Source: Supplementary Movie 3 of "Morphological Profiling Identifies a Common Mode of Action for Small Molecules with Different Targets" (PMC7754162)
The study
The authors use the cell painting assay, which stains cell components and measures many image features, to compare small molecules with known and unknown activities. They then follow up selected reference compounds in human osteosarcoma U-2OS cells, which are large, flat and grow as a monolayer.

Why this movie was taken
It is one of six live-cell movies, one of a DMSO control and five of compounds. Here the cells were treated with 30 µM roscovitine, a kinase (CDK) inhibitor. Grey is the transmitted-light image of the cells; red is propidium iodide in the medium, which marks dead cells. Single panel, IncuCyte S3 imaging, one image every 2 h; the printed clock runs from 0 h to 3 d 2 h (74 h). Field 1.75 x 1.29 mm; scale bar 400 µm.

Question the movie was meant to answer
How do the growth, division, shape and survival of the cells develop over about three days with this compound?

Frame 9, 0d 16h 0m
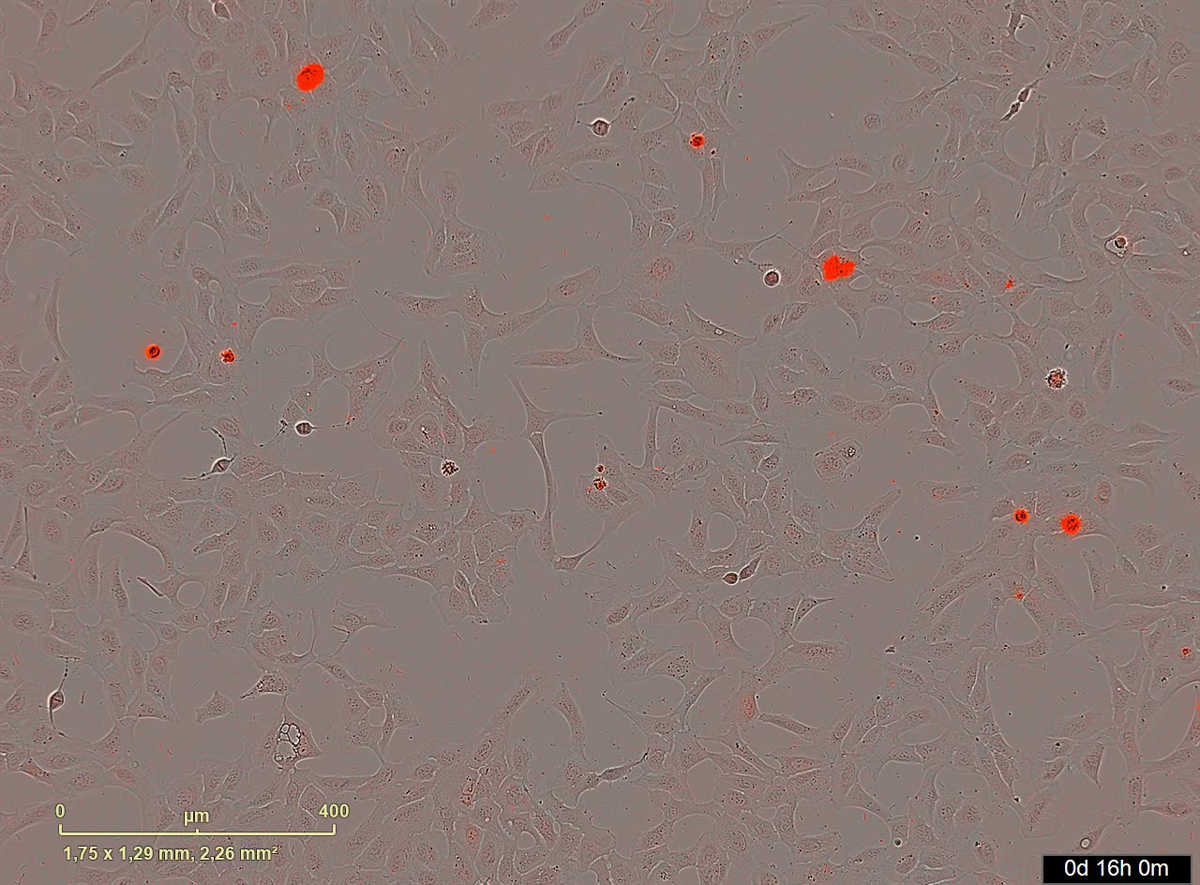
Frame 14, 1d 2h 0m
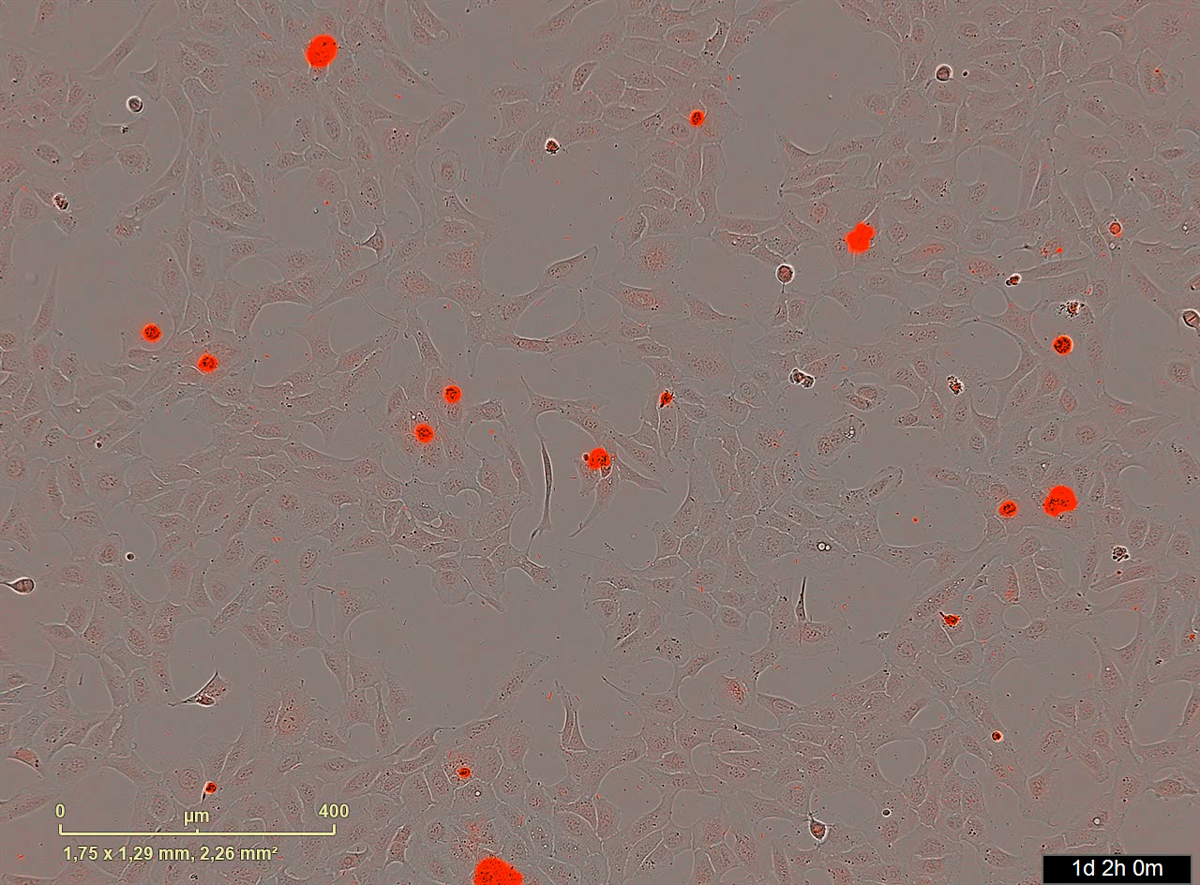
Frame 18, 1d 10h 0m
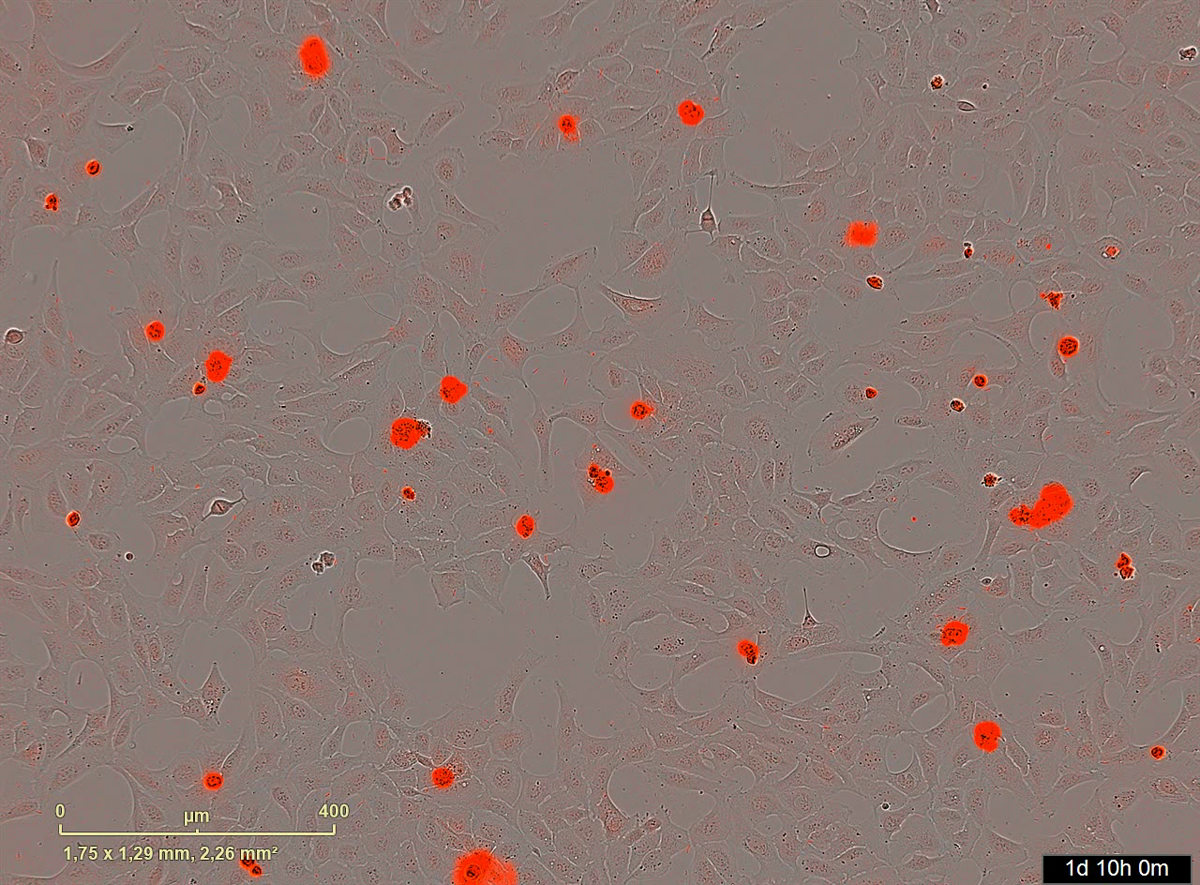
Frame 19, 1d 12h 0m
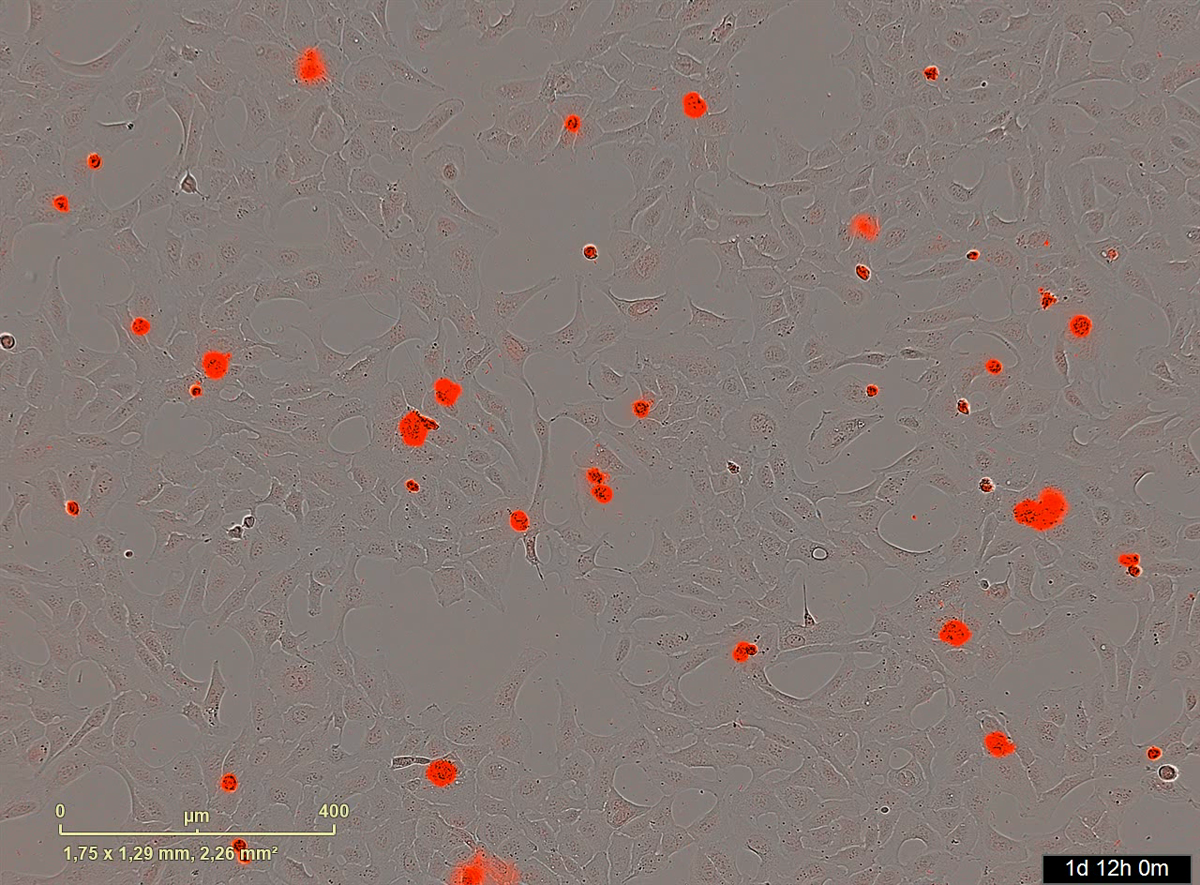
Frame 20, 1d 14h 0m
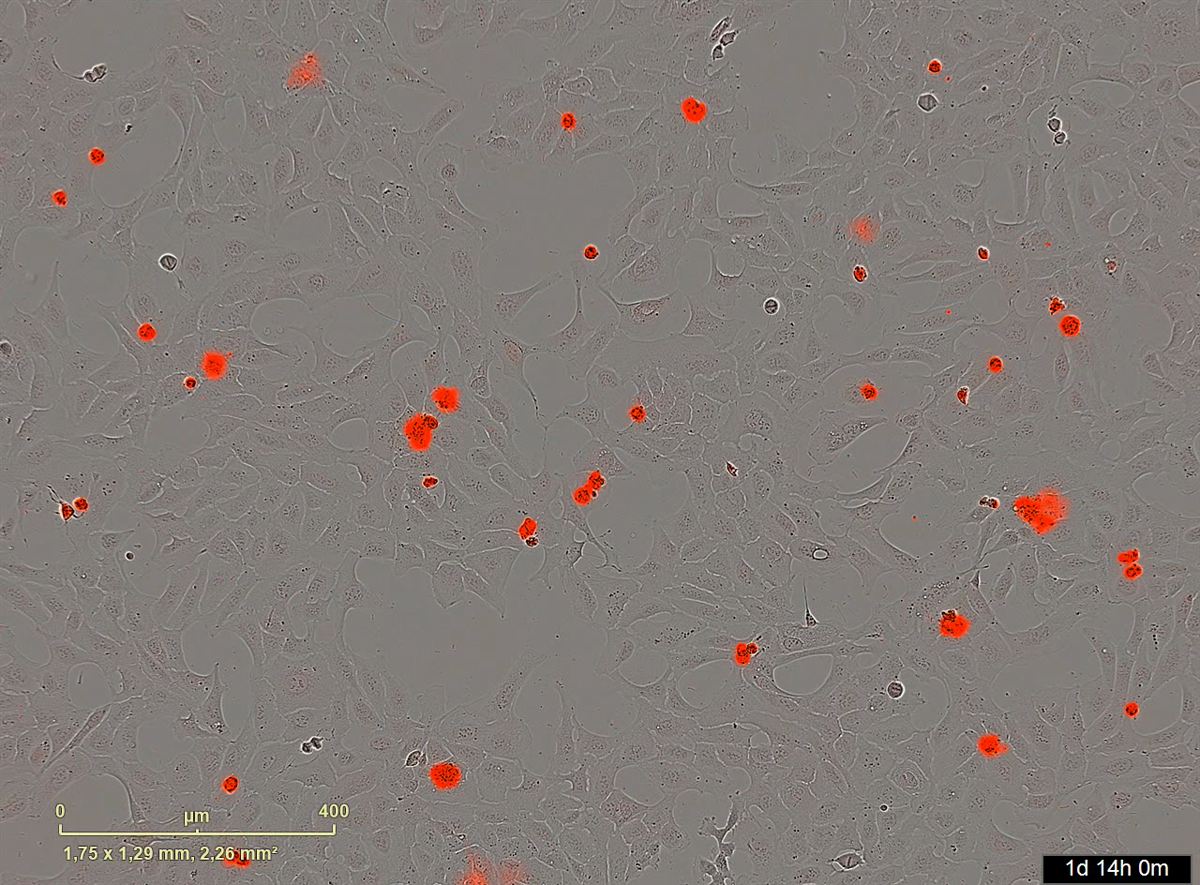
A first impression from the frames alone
A weakly labelled dead body seems to become enclosed in a vacuolated living cell, which later dies at the same spot. Seen: a round cell at 16 h takes up propidium iodide by 18 h. It then stays small and weakly, almost ring-like labelled until about 36 h, while nearby corpses become saturated and swell. From about 38 to 50 h the same place holds a spread, vesicle-filled cell with only faint internal dye. The site then holds a shrunken body at 52 h, partly labelled at 54 h and strongly labelled by 58 h. Notes describe only the later vacuolated cell, not the earlier corpse. Inference: a neighbouring tumour cell may have engulfed the corpse, digested its DNA in phagolysosomes (hence weak dye and vacuoles), and then died. Known: epithelial and tumour cells can act as non-professional phagocytes. Identity across 2 h gaps is inferred from position, and a live cell lying under or over the corpse would look similar.

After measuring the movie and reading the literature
A cell carries a dead neighbour, then dies
In one bone-cancer cell of a roscovitine-treated culture, a small dead neighbour lay within the living cell's outline in 12 of 12 images over about a day before that cell also died; whether it was truly swallowed, and whether it did any harm, could not be tested.

Two tests this claim needs cannot be run on the movie: depth, to show that the corpse was inside and not on top of the cell, and a comparison of many hosts with non-hosts, to show that uptake mattered. What follows is one followed event.

A spread cell rounds at 16 h and is propidium iodide positive at 18 h. It stays a compact red body with a bright granule at its side. From 28 to 50 h this pair lies within one living cell's outline in 12 of 12 frames and moves with it; the body's net path from 26 to 50 h is about 110 µm. At 52 h the cell is round and blebbing, and dye rises about twentyfold by 60 h. So the link from early corpse to later dying cell holds; a swap of unrelated cells is unlikely.

Several measurements weaken the rest. The cell is not vesicle-filled; it has one body, one bright granule and a few dark ones. The body lost 23 % of its signal from 18 to 34 h but only 11 % after apparent entry, and most of its area loss came before entry. The larger fade after 34 h coincides with a change of red display across the movie; all 16 stable dim comparators dropped too. Digestion is therefore not shown.

The DMSO movie is more helpful. One body followed from f12 to f19 at constant display falls from 7.0k to 3.8k and breaks up beside a living nucleus. Four other tracks also fall, though all were selected for being compact and dim, and another body stayed bright. Montages of the five other movies hold similar candidates, mixed with debris and not verified. Nothing suggests that roscovitine is required.

I favour ordinary uptake of a corpse by a neighbour, about 65 %, with a corpse carried on the surface at about 27 %. That uptake killed the cell is about 6-8 %: one host of one died, in a field where red blobs rise from 13 at 16 h to 63 at 74 h, and published engulfing cancer cells mostly stay intact.

The source paper's figure of this experiment, Figure 5, gives population curves only, and searched text and supplement do not mention engulfment. Uptake of dead kin by adherent cells is known (PMC7864402, PMC6695441). What remains new is a single followed host under roscovitine, with enclosure unproven.

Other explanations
A) Corpse stuck to the upper surface of a live cell and carried: about 27 %. For: 10x widefield, little signal loss after 28 h. Against: 12 of 12 frames within the outline while the cell changed shape.
B) Entosis, the inner cell going in alive: about 5 %. For: at 16 h a dark round core lies in a larger outline. Against: spread at 14 h and PI positive by 18 h, ahead of the host outline at 28 h.
C) Corpse leaves and an unrelated cell arrives: about 3 %. Against: frame-by-frame trace with its granule.
D) Fading is a display artefact: accepted for the drop after 34 h. It does not bear on position or host death.
E) Uptake killed the host versus coincident drug death: not separable with n = 1; coincidence favoured.

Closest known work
Nearest opened: PMC7864402 (passages): homotypic necrotic cells engulfed by adherent mesenchymal and epithelial normal lines. Same: living adherent cells take up dead kin. Differs: heat-killed prey, normal lines, confirmed by nuclear shape and tubulin. Left as new: only one roscovitine-treated U-2OS host followed until it died, with enclosure unproven.
PMC6695441 (opened, passages): 21 of 21 normal cell lines phagocytic; says uptake by cancer cells has been described for decades.
PMC9632905 (opened, passages): doxorubicin-senescent MCF-7 engulf neighbours, IncuCyte S3 every 2 h at 20x; mentions efferocytosis of dead or dying cells as possible.
PMC6006149 (opened, passages): irradiated or drug-treated cancer cells engulf neighbours; most engulfing cells stay intact, which speaks against uptake generally killing hosts.
PMC5127503 (opened, passages): roscovitine in osteosarcoma lines; no engulfment passage returned.
Abstract only: PMC3312890 (astrocytes engulf corpses), PMC5505699 (mitotic entosis).

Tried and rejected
Ring contrast as a test of enclosure: uninformative. Late dimness as DNA digestion: rejected, comparators dim together. Automated compact-dim search: recovers the known case (main track #8) but also nuclei, needles and debris, so no rate is taken. DMSO tracks #0 and #1 converged on one object in a check and are counted once; f10-f11 values may belong to the neighbouring body, so only f12-f19 is used, which replaces my earlier 'three quarters lost'. My earlier '40 % area loss' mostly preceded apparent entry and is withdrawn as evidence of digestion. A dying cell near the DMSO case at f28 is not accepted as host death. Wider wording that uptake occurs in all six movies is withdrawn, since montage candidates were not verified one by one.

